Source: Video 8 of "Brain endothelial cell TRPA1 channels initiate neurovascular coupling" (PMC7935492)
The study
The authors dissect small vessel trees from the mouse brain, an arteriole with its capillaries still attached, mount and pressurise them in a chamber, and puff drugs from a micropipette onto the far ends of the capillaries. They ask how signals start and travel in capillary endothelial cells.

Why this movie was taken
It tests the role of extracellular calcium in the response to ATP. The preparation comes from a Cdh5-GCaMP8 mouse, in which only endothelial cells express the calcium indicator GCaMP8 (shown in grey, brighter when calcium rises). It is bathed in artificial cerebrospinal fluid without calcium. ATP (10 µM) is puffed onto the distal capillary ends after 10 s. Companion movies show ATP with normal calcium and after calcium is put back. Single panel, widefield fluorescence, 20x objective. The printed clock runs from 00:00 to 01:00, apparently min:s. Scale bar 50 µm. The pipette is not labelled in the frames.

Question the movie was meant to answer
With no calcium in the bath, does endothelial calcium change after the ATP puff, and if so, when and where?

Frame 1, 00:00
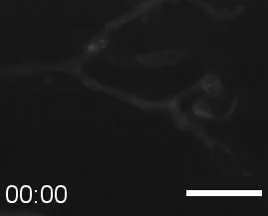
The endothelial cells of this capillary tree are at rest, about 10 s before ATP arrives. They form a single-layered tube: a stem divides into an upper and a lower branch. The lower one divides again toward the free ends, and a third branch, out of focus, appears to leave the upper one just beyond the fork and run between them. At roughly 5–7 µm wide where in focus, these are capillary-sized vessels. Only the endothelium carries GCaMP8, so pericytes and any smooth muscle upstream are present but unseen.

In brain, capillary endothelial cells sense substances released by nearby cells and pass signals upstream to the arteriole, which adjusts blood flow. ATP can raise their calcium by two broad routes: P2Y receptors coupled to Gq make IP3, which releases calcium from the endoplasmic reticulum, while P2X and other channels admit it from outside. With no calcium in the bath, entry should be largely abolished, so a rise after the puff would point to stores. A missing response would be harder to read, because stores can run down in calcium-free solution.

GCaMP8 is now dim along every branch, consistent with low resting cytosolic calcium. A compact bright body with a few small bright granules lies just beyond the first fork, where the third branch leaves, and a rounded distal end is slightly brighter. One frame cannot tell whether these are local calcium, denser indicator, thicker cell bodies or autofluorescence.

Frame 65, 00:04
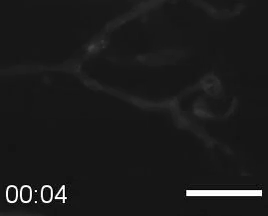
The capillary endothelium stays at rest, with no calcium event in any branch over these four seconds, still before the ATP puff. GCaMP8 remains dim from the stem to the free ends and varies no more than it does from moment to moment, so no cell shows a detectable calcium rise and no wave travels along the tube. This quiet stretch is the baseline for judging ATP. It cannot show whether the endoplasmic reticulum still holds releasable calcium, because a full store and a depleted one can both accompany low cytosolic calcium.

The bright body and granules beyond the first fork persist in the same places without flashing, which argues against brief, repeated store-release events there. The compact body is living, indicator-filled endothelium: with calcium in the bath (Videos 7 and 9) the same spot brightens about four- to fivefold after ATP. Its resting brightness therefore probably reflects a thick cell body or a vessel seen end-on, where more GCaMP8 lies in the light path. The small granules beside it may still be autofluorescent.

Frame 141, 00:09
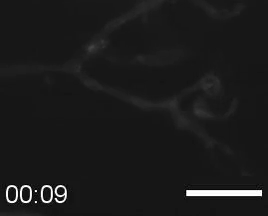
The capillary endothelium is still at rest as the baseline closes, about a second before the ATP puff. GCaMP8 stays dim and steady from the stem through both forks to the free ends, so no cell shows a detectable calcium rise, and the vessels keep their position and calibre. The bright body beyond the first fork also holds steady, as expected of a resting cell with much indicator rather than one releasing calcium.

About nine seconds without a spontaneous event means that a clear rise soon after the puff, especially one starting at the distal ends, could reasonably be attributed to ATP. The limit is sensitivity: with GCaMP8 this dim, very small or highly localised calcium signals could go unseen, and resting calcium may already have been lowered by the calcium-free bath, which this movie alone cannot show.

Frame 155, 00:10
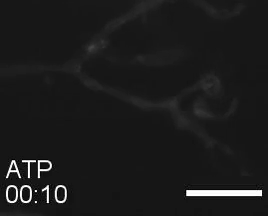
[clock 00:10] ATP delivery is now marked as starting, but the capillary endothelium has not yet responded: GCaMP8 is as dim at the distal ends, along both branches and in the stem as it was a second ago, and no vessel has moved or changed calibre.

This first moment says nothing yet about whether calcium can rise without external calcium. ATP must still leave the pipette and reach the cells. If it then acts through Gq-coupled P2Y receptors, the cell must activate phospholipase C, build up IP3 and open IP3 receptors on the endoplasmic reticulum, which in other cells usually takes from under a second to several seconds. P2X channels open within milliseconds, but have almost no calcium to admit here. A store-driven response would therefore probably appear after a short delay, first where ATP arrives at the distal ends. Continued silence would fit either a need for calcium entry or depleted stores.

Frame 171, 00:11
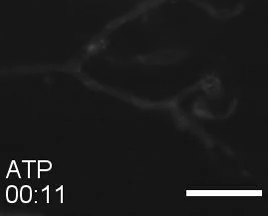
The capillary endothelium has still not visibly responded about one second into the ATP puff. GCaMP8 stays at its baseline level at the distal ends, where ATP should arrive first, and no rise appears in the branches, at the forks or in the stem. The bright body beyond the first fork is also unchanged.

The endothelium therefore shows no detectable immediate calcium rise, and the place that matters most is the far tip of the lower branch. In the same tree with calcium in the bath (Videos 7 and 9), that tip is already brightening by this time, within about a second of the label. Its silence here fits the loss of fast entry through P2X or other channels along with external calcium. Store release remains open: one second is still within the usual delay for receptor-driven IP3 production, and in the companion movies most other branches have not responded by now either, so the next several seconds will be more informative.

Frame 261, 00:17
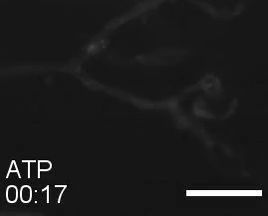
The capillary endothelium remains silent about seven seconds into the ATP period: GCaMP8 stays at baseline in the distal ends, all branches and the stem, with no local flash, no wave toward the stem and no change in vessel calibre.

This silence says more than the one at 00:11, because most of the usual delay for Gq-coupled receptors to build up IP3 and open endoplasmic reticulum channels has now passed. It is also a strong contrast with the same tree in normal calcium (Video 7), where by now the distal tip, the middle branch and the cells around the first fork are several times brighter than at rest. A prompt, large release from stores therefore looks less likely, and the result leans toward ATP needing calcium entry from outside. Late or dilute ATP is an unlikely reason, because the same kind of puff reaches this tree within about a second in the companion movies. Run-down stores remain possible, so that IP3 forms but has little to release, as does a release too small for this dim indicator. A slower response could still appear.

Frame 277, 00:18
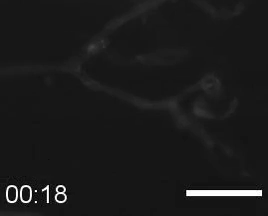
The capillary endothelium has stayed silent through the whole marked ATP period, which ends here after about eight seconds. GCaMP8 remains at baseline in the distal ends, all branches and the stem, and no cell brightens as the label disappears. The label probably marks the length of the puff, though it could be only an annotation.

If ATP delivery has stopped, the nucleotide around the distal ends should now fall as it diffuses into the bath and, as known from other vessels, as surface ectonucleotidases break it down towards adenosine. The cells have therefore probably had their strongest exposure without a detectable calcium rise. With calcium present, the signal in this tree climbs from the distal tip to the stem within this same period (Videos 7 and 9), so the silence adds real weight to the case that the response needs external calcium. It does not separate lost entry from run-down stores. IP3 signalling can outlast its stimulus, so a delayed release remains possible in the coming seconds.

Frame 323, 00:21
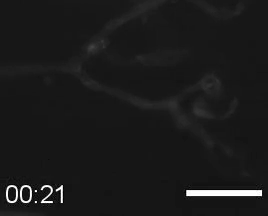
The capillary endothelium stays silent for about three seconds after the ATP label disappeared. GCaMP8 remains at baseline in the distal ends, all branches and the stem, with no late flash, no wave toward the stem and no change in calibre, so there is no sign so far of release outlasting the stimulus.

About eleven seconds have now passed since the puff began, which makes a slow IP3-driven release somewhat less likely, though not excluded. The store route does exist in cultured brain endothelium: in a human line, 50 µM ATP fails to raise calcium once the endoplasmic reticulum has been emptied [PMC8128821]. In such cells external calcium mainly sustains the later phase, so filled stores coupled to active P2Y receptors should still give an early peak without it. Its absence here suggests that ATP, at the 10 µM used, mainly opens an entry path in these native capillary cells, or that their stores are already too empty to contribute. The movie cannot separate the two.

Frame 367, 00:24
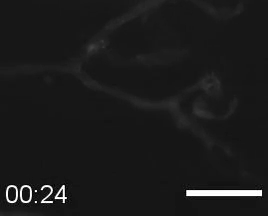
The capillary endothelium remains silent about 14 s after the puff began and 6 s after the ATP label disappeared. GCaMP8 shows no rise in the distal ends, any branch or the stem, no wave travels upstream, and the vessels hold their calibre. If anything, the signal has drifted down by about 1% from baseline, which bleaching could explain and which is not evidence of falling calcium.

This extends the negative result into the period when any late, IP3-driven release would be expected to appear. Steady calibre carries little information about signalling here, because these thin segments would probably change little, and the arteriole that would respond is not identifiable in view. The cells can still respond: when calcium is put back (Video 9), the same tree brightens about fourfold at the distal tip and in the stem. That argues against cell damage or lost receptors here, but because restored calcium could also refill the stores, it does not by itself separate entry from store depletion.

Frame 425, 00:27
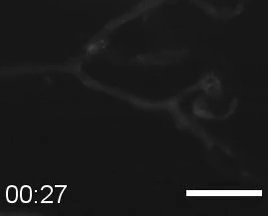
The capillary endothelium remains silent about 17 s after the puff began and 9 s after the ATP label disappeared. GCaMP8 stays at baseline in the distal ends, all branches and the stem, with no local flash or wave, so the slight fading noted at 00:24 has not developed into a clear fall in calcium. The wait for a delayed store release is simply longer, and the choice between lost entry and empty stores is unchanged.

The cells also show no gross damage that would explain the silence. Calcium-free solution can weaken cadherin junctions between endothelial cells, yet the tubes stay continuous and keep their dim GCaMP8, which argues against widespread rupture or leakage of indicator during the recording. Subtle junction loosening would not be resolved here, but it cannot have been severe: once calcium is returned (Video 9), ATP at the distal ends again raises calcium as far as the stem.

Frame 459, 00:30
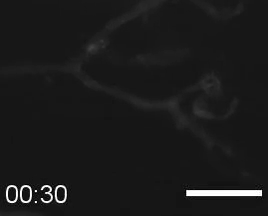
The capillary endothelium did not visibly change: about 20 s after the puff began and 12 s after the ATP label disappeared, GCaMP8 stays at baseline in the distal ends, all branches and the stem. No local flash or wave occurs in this interval, so a delayed store release becomes a little less likely, while lost entry and empty stores both remain open.

A silent calcium indicator does not mean that ATP did nothing. If these cells use P2X receptors, those channels also pass sodium and potassium, so ATP could still have changed the membrane voltage without calcium in the bath. Likewise, P2Y receptors could have activated phospholipase C and lowered PIP2, a lipid that in brain capillary endothelium supports Kir2.1 potassium channels and restrains TRPV4 channels [PMC6117155]. GCaMP8 reports neither, so the negative result applies only to detectable cytosolic calcium.

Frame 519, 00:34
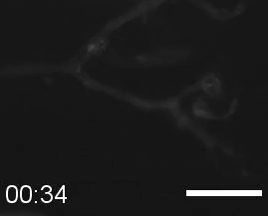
[clock 00:34] The capillary endothelium did not visibly change: about 24 s after the puff began and 16 s after the ATP label disappeared, GCaMP8 stays at baseline in the distal ends, both branches and the stem, with no flash or wave. The free ends look slightly softer in outline, but this is no larger than image variation and does not indicate falling calcium.

The silence also allows a reading between "entry only" and "empty stores". In other cells, IP3 receptors open best when IP3 and a little cytosolic calcium act together. Calcium entering through the membrane could therefore normally help trigger release, so that without it even partly filled stores stay shut. This is a guess that the movie cannot test, but it means that a need for external calcium would not by itself prove that all the calcium in a normal ATP response comes from outside.

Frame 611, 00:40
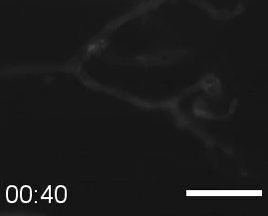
The capillary endothelium did not visibly change: about 30 s after the puff began and 22 s after the ATP label disappeared, GCaMP8 stays at baseline in the distal ends, all branches and the stem, with no flash, wave or change in calibre. The bright body beyond the first fork also persists without flashing.

That body makes this late window informative. With calcium in the bath (Videos 7 and 9) most of the tree has nearly recovered by this time, but the cell there is still about twice its resting brightness or more. Neither the fast rise nor this long tail occurs here, so the cells lack a sustained calcium signal as well as an early one. If ATP has mostly diffused away or been broken down, a rise starting now would be hard to tell from spontaneous activity. The continuing quiet suggests that neither ATP nor its likely breakdown products, such as ADP and adenosine, set off a lasting calcium signal under these conditions. Lost entry and empty stores still cannot be separated.

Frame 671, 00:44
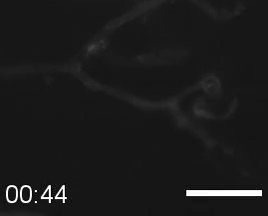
The capillary endothelium did not visibly change: about 34 s after the puff began and 26 s after the ATP label disappeared, GCaMP8 shows no rise in the distal ends, any branch or the stem, and the vessels hold their calibre. The tree is about 2% fainter than at the start, which slow bleaching could explain as easily as falling calcium.

The long record also lacks clear spontaneous activity. In brain, capillary endothelial cells are known to produce local calcium events through IP3 receptors, from small, brief ones to compound events lasting up to a minute [PMC10441279], and entry channels such as TRPV4 probably contribute. The calcium-free bath could be keeping them quiet, but that is a weak guess: in normal calcium (Video 7) the same tree shows no clear event in the ten seconds before ATP either. Its cells may simply be quiet at rest in this preparation, and small events could escape this dim widefield signal.

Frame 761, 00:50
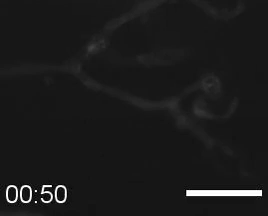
[clock 00:50] The capillary endothelium did not visibly change: about 40 s after the puff began and 32 s after the ATP label disappeared, GCaMP8 shows no rise in the distal ends, either branch or the stem, and no wave or change in calibre occurs. The marginal fading at the free ends noted at 00:44 has not become a clear fall, so it still gives no evidence of dropping calcium.

The steadiness also bears on store loss. If stores are running down in the calcium-free bath, they are probably doing so by slow leak, with plasma-membrane pumps exporting the calcium quickly enough that cytosolic calcium never rises detectably. In many cells, emptying stores activates STIM proteins, which open Orai channels in the plasma membrane, but without external calcium that entry would be invisible here. Quiet GCaMP8 therefore cannot tell full stores from empty ones.

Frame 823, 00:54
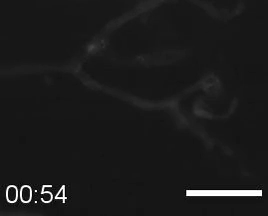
The capillary endothelium did not visibly change: about 44 s after the puff began and 36 s after the ATP label disappeared, GCaMP8 shows no rise in the distal ends, any branch or the stem, and no wave or change in calibre occurs. The rounded distal end stays as it was. Its silence says little, because it hardly responds to ATP even with calcium in the bath: not at all in Video 7 and weakly in Video 9.

Removing calcium probably did not silence the cells by weakening ATP itself. Calcium binds part of the ATP and restrains some P2X receptors, so calcium-free solution can leave ATP at least as effective on them, although the effect depends on subtype: P2X3 has been reported to be helped by calcium when magnesium is present [PMC6590987]. If the endothelium has such receptors, they may have opened and carried mainly sodium and potassium, which GCaMP8 cannot report. That is a guess, and it leaves lost entry and empty stores unresolved.

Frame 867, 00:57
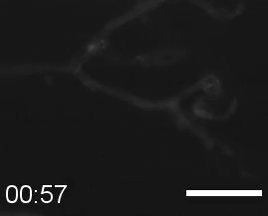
The capillary endothelium did not visibly change: about 47 s after the puff began and 39 s after the ATP label disappeared, GCaMP8 shows no rise in the distal ends, any branch or the stem, and the bright body beyond the first fork holds steady. So far the movie's answer is that no detectable calcium rise follows the puff, at any time or place in view.

If calcium really stayed low, the outputs that depend on it should have stayed off too. In other work on brain capillaries, IP3-receptor calcium signals activate nitric oxide synthesis, which directs local blood flow [PMC10441279]. That arm was therefore probably not engaged here, although this movie measures neither nitric oxide nor arteriole diameter. Purely electrical signalling could still have occurred unseen, and lost entry and empty stores remain unresolved.

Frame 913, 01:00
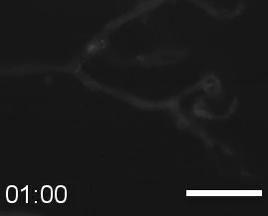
The capillary endothelium ends the recording as it began, with no detectable calcium rise about 50 s after the puff began and 42 s after the ATP label disappeared. GCaMP8 stays at its dim baseline in the distal ends, all branches and the stem, apart from about 2% slow fading, so the movie's answer is that, without bath calcium, no response to ATP appears at any time or place in view.

The simplest reading is that the ATP response depends on external calcium, probably through an entry channel such as a P2X receptor. The same tree responds with calcium in the bath (Video 7) and again when it is put back (Video 9), which makes poor delivery and dead cells unlikely. In another tree the P2X blocker PPADS abolishes the visible response (Videos 5 and 6), which fits P2X entry, though PPADS also blocks some P2Y receptors. Separating lost entry from empty stores would need a direct test of the stores, such as applying a calcium ionophore or blocking the endoplasmic reticulum pump in calcium-free solution: a GCaMP8 rise would show that releasable calcium was still there.

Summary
Brain capillary endothelial cells form a tube that senses local chemical signals and can pass them upstream to the arteriole. ATP could raise their calcium in two ways: P2X or other channels admit it from outside, while Gq-coupled P2Y receptors make IP3, which releases it from the endoplasmic reticulum. Here the bath holds no calcium, so a clear rise would have pointed to stores.

From 00:00 to 00:09 the endothelium was at rest, with dim, steady GCaMP8 from the stem to the free ends. The ATP label was on from about 00:10 until about 00:18, and no cell brightened. The cells then stayed silent until 01:00, with no delayed release, no wave toward the stem and no visible change in calibre. The tree faded by about 2% over the minute, which bleaching can explain. The same tree responds when calcium is present: the distal tip brightens within about a second of the ATP label, the middle branch and first fork follow, and the signal reaches the stem by about 00:18 (Video 7) or 00:14 (Video 9). The silence here is therefore not simply poor delivery or dead cells.

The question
No: without bath calcium, the endothelium shows no detectable calcium rise after the ATP puff, at any time or place in view. The baseline (00:00), the ATP period (00:11, 00:17) and the later frames (00:27, 00:44, 01:00) show the same dim GCaMP8 in the distal ends, branches and stem. A response one-twentieth the size of that in Video 7 should have stood out in the middle branch, if the display ranges are comparable; smaller or very local signals could be missed. Silence tells most where the tree normally responds (distal tip, middle branch, first fork, lower branch, stem) and little in the upper branch and rounded end, which barely respond even with calcium. Together with the companion movies this supports a need for external calcium, and block by PPADS in another tree (Video 6) fits P2X entry. It does not separate lost entry from run-down stores: restored calcium could also refill the stores, and PPADS blocks some P2Y receptors too.

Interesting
1. The compact bright body beyond the first fork never flashes here, but with calcium it brightens four- to fivefold after ATP and stays raised longer than most of the tree. It is therefore endothelium rich in indicator, lying where the middle branch leaves, perhaps a thick cell body or a vessel seen end-on (moderately sure). The small granules beside it may be autofluorescent (low confidence). Confocal sections and GCaMP-negative vessels would test this.

2. No cell shows clear spontaneous activity, although brain capillary endothelium is known to produce local IP3-receptor calcium events [PMC10441279]. Removing calcium may quiet the cells, but the same tree is also quiet for ten seconds before ATP in normal calcium, so low resting activity or limited sensitivity is as likely (low confidence). Longer confocal recordings of one tree before and after calcium removal would test this, and a pump blocker or ionophore would show whether the stores are full.

3. One distal end is rounded, about 13 µm across, with a brighter rim and darker centre. It does not respond to ATP in Video 7 and responds only weakly in Video 9, while its neighbours brighten. It could be a sealed, injured cut end or a curled segment, or simply lie outside the ATP stream (low confidence). Nuclear and membrane dyes with a viability stain, and a direct puff onto it, would distinguish these.

